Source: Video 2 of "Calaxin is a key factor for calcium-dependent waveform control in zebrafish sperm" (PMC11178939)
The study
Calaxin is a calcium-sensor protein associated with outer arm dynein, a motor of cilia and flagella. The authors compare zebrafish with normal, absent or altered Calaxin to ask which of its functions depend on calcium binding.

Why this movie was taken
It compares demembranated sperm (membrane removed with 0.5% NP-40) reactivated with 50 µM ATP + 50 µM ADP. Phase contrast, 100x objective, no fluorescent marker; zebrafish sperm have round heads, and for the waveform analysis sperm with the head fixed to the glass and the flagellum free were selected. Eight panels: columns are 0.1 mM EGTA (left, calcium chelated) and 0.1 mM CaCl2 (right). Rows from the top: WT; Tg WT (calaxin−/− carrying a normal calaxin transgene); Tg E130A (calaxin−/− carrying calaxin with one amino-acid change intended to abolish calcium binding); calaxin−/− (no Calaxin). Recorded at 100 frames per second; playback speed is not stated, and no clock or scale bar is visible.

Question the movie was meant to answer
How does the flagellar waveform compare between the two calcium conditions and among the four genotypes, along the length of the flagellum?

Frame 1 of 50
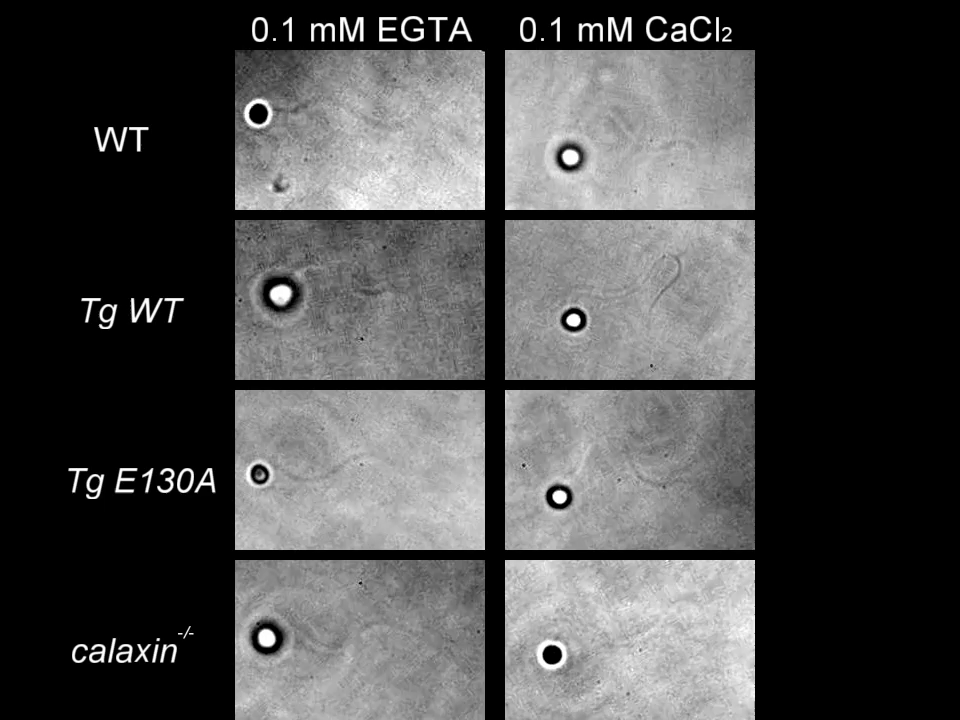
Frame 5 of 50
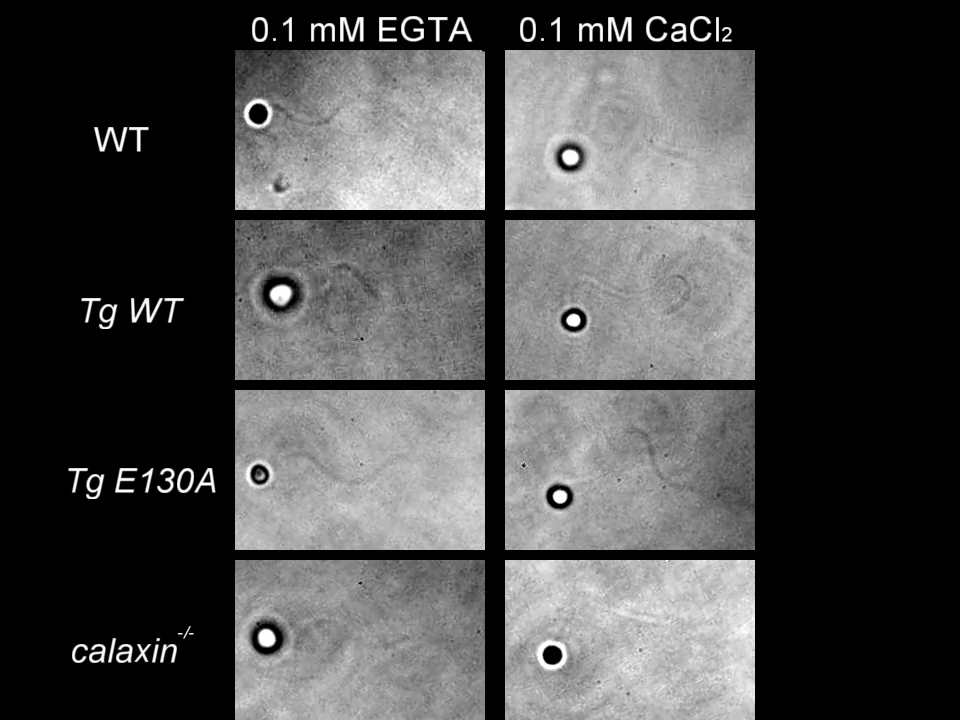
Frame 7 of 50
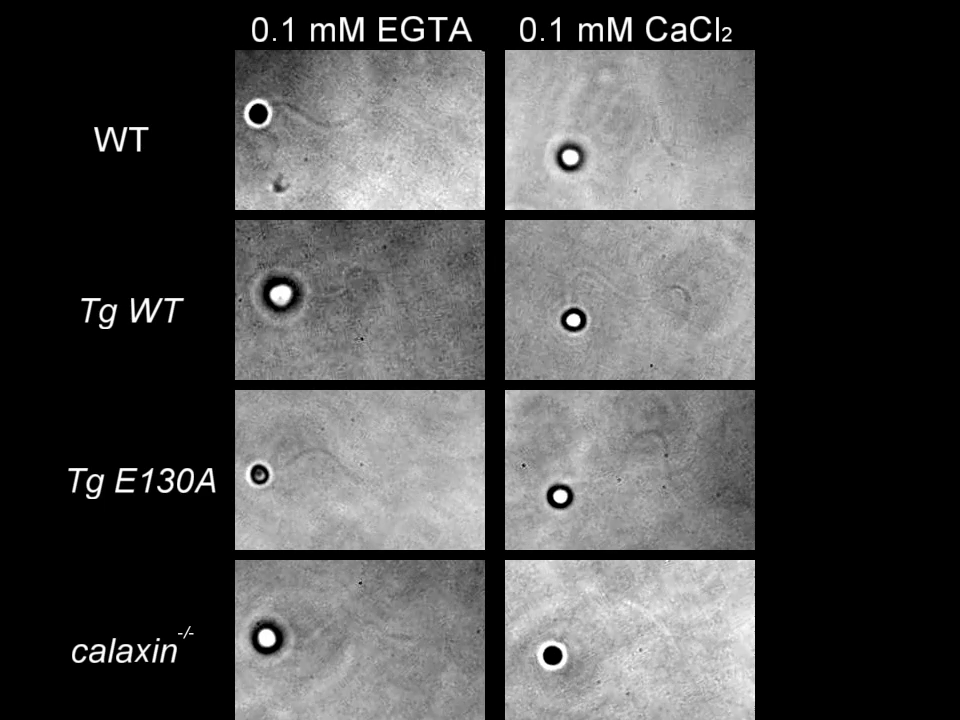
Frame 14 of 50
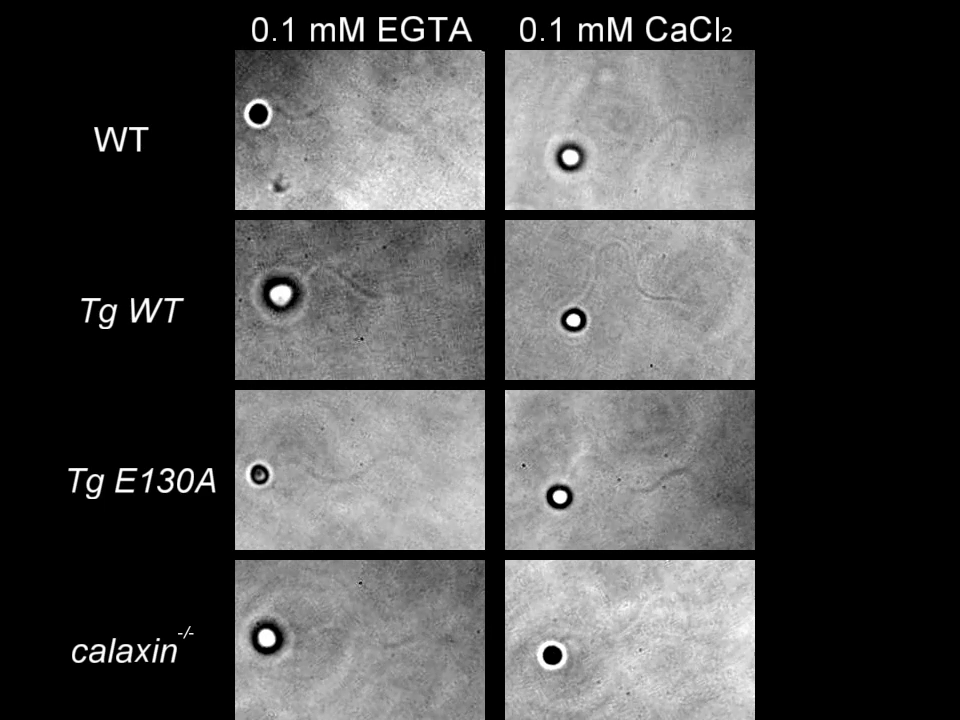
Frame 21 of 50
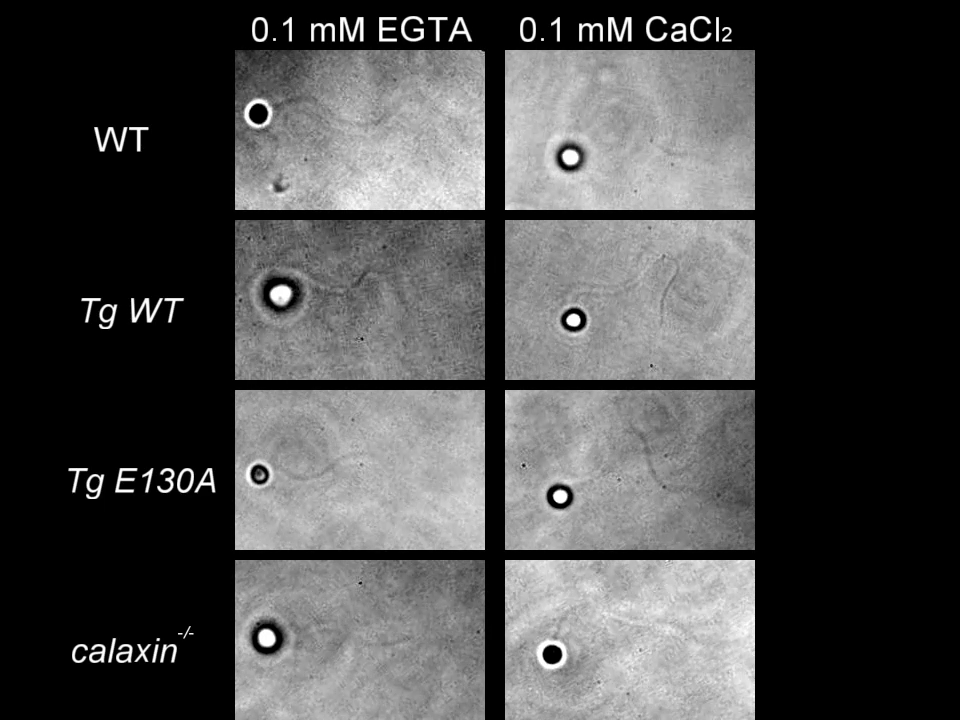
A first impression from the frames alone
Slower beating accompanies calcium in every genotype, including calaxin−/−. Shapes recur after about 15 (WT), 20 (Tg WT), 16 (E130A) and 18 (calaxin−/−) frames in calcium. In EGTA they recur after about 11, 11–12, 10 and 8 frames. The background asks about waveform, so a rhythm change without Calaxin is unexplained. It suggests that another calcium sensor, or the larger bends themselves, delays side-switching. Reactivated Ciona sperm reportedly become asymmetric in calcium without a significant frequency change (PMC10061002). Each condition is one cell, so a chance difference between cells remains possible.

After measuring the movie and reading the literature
Calcium sperm beat slower in all four genotypes
In all four pairs of zebrafish sperm shown (one cell per condition), including the pair with no Calaxin, the cell in calcium beats more slowly than the cell without it, and the source paper already plots and discusses this slowing.

A flagellum's beat rate depends on how fast its dynein motors work and switch sides. The question is whether calcium lowers this rate even without the calcium sensor Calaxin.

What cannot be tested comes first. Each condition is one cell, and no cell is seen in both buffers, so the clip cannot separate calcium from cell-to-cell variation. The other movies do not help: armc4-/- calcium panels are labelled vibrating or immotile, and the embryonic cilia have no calcium comparison. The paper's test in calaxin-/- is not significant (p = 0.31).

What is seen: in 4 of 4 pairs the calcium cell is slower. After removing image shift and a whole-panel ripple that fakes periodicity, shapes recur every 11 frames in WT EGTA and 15 in calcium, 12 and 20 in Tg WT, and 10.3 and 16 in E130A. E130A in calcium also fits 8 frames nearly as well by the automatic score. In calaxin-/-, calcium gives 18 frames with every mask (shuffle p = 0.003). EGTA gives 8 or its double, 15.5; frames 2, 10, 18, 25, 33 and 41 settle it at about 7.8. At 100 frames per second the drops are 27-57%.

The source paper already reports this. Fig S2C plots these eight conditions with 5-14 sperm each; slowing is significant in WT and E130A, not in calaxin-/- or Tg WT. The Discussion uses the slowing to argue that Calaxin is not the only calcium-dependent regulator and names inner arm dynein.

The movie pair overstates the published calaxin-/- effect: 57% here against about 41% in the mean, and two of six EGTA cells there beat near 6 Hz, inside the calcium range. From dots read by eye, Welch p is 0.019 and rank p 0.055, both unadjusted. The calaxin-/- drop is compatible with the WT drop, but with a wide interval. So slowing without Calaxin is likely, not shown.

Bigger bends as the cause are weakly opposed by E130A, which slows without a significant gain in curvature. General impairment is not excluded, since calcium also reduces reactivation. Ciona sperm show no significant frequency change between pCa10 and pCa5, so nothing is claimed beyond these zebrafish models at this ATP and ADP.

Conclusion: observation confirmed, mechanism untested, already in the source paper, low interest. Buffer exchange on single calaxin-/- cells would settle what remains.

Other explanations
1. Chance difference between cells, for calaxin-/- only (about 20%). For: n = 1 pair here; overlap and p = 0.31 in Fig S2C. Against: 4 of 4 movie pairs agree in direction, and the mean drop (about 41%) resembles WT (about 43%).
2. Larger static bend delays side-switching, with no separate frequency sensor (about 20%). For: calcium raises basal curvature in WT and Tg WT. Against: E130A slows by about 31% (p = 0.048) without a significant gain in basal curvature (p = 0.45); a non-significant gain is not zero gain, so this is weak. No cell-by-cell test of curvature against frequency was run.
3. Calcium impairs reactivation in general rather than acting through a regulatory sensor (about 20%). For: fewer sperm reactivate in pCa4, none at 150 uM ATP or more. Not excluded.
4. Different frame rate or sampling between panels (about 3%). Against: frequencies agree with Fig S2C; no repeated frames.
5. Illumination or vibration ripple mistaken for a beat (about 2%). The ripple is real and biases a plain Fourier estimate, but whole shapes recur by eye.
Rivals 2 and 3 are compatible with the main explanation, so the figures do not sum to 100.

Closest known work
Nearest: PMC11178939 (source, opened): same observation, same genotypes, same inference; it reports calaxin-/- as not significant. Left as new: nothing beyond an approximate re-reading of its own dots.
PMC10061002 (opened): demembranated Ciona sperm show no significant frequency difference between pCa10 and pCa5 over 0.05-1 mM Mg-ATP, although asymmetry rises. This goes against a general calcium slowing of sperm. Differs in species, calcium level, and no added ADP in the passages read.
PMC10139691 (opened in passages): intact zebrafish calaxin-/- and armc4-/- sperm beat at lower frequency; no reactivation with and without calcium in those passages.
PMC4415241 (not opened, abstract only): review of calcium sensors of outer arm dynein.

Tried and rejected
Plain Fourier and autocorrelation peaks were misleading: whole-panel ripple gave 20.4 frames in calaxin-/- EGTA and 4.4 in calaxin-/- Ca, and background pixels show the same peaks. Taken at face value, 20.4 frames would have reversed the calaxin-/- result; frame matching and the cleaned signal reject it. Removing shift and contrast alone was not enough. The first reader's 'unexplained' is rejected: the paper plots and discusses the slowing. A statement that the paper's null is simply low power was withdrawn: unadjusted tests on eye-read dots straddle 0.05.

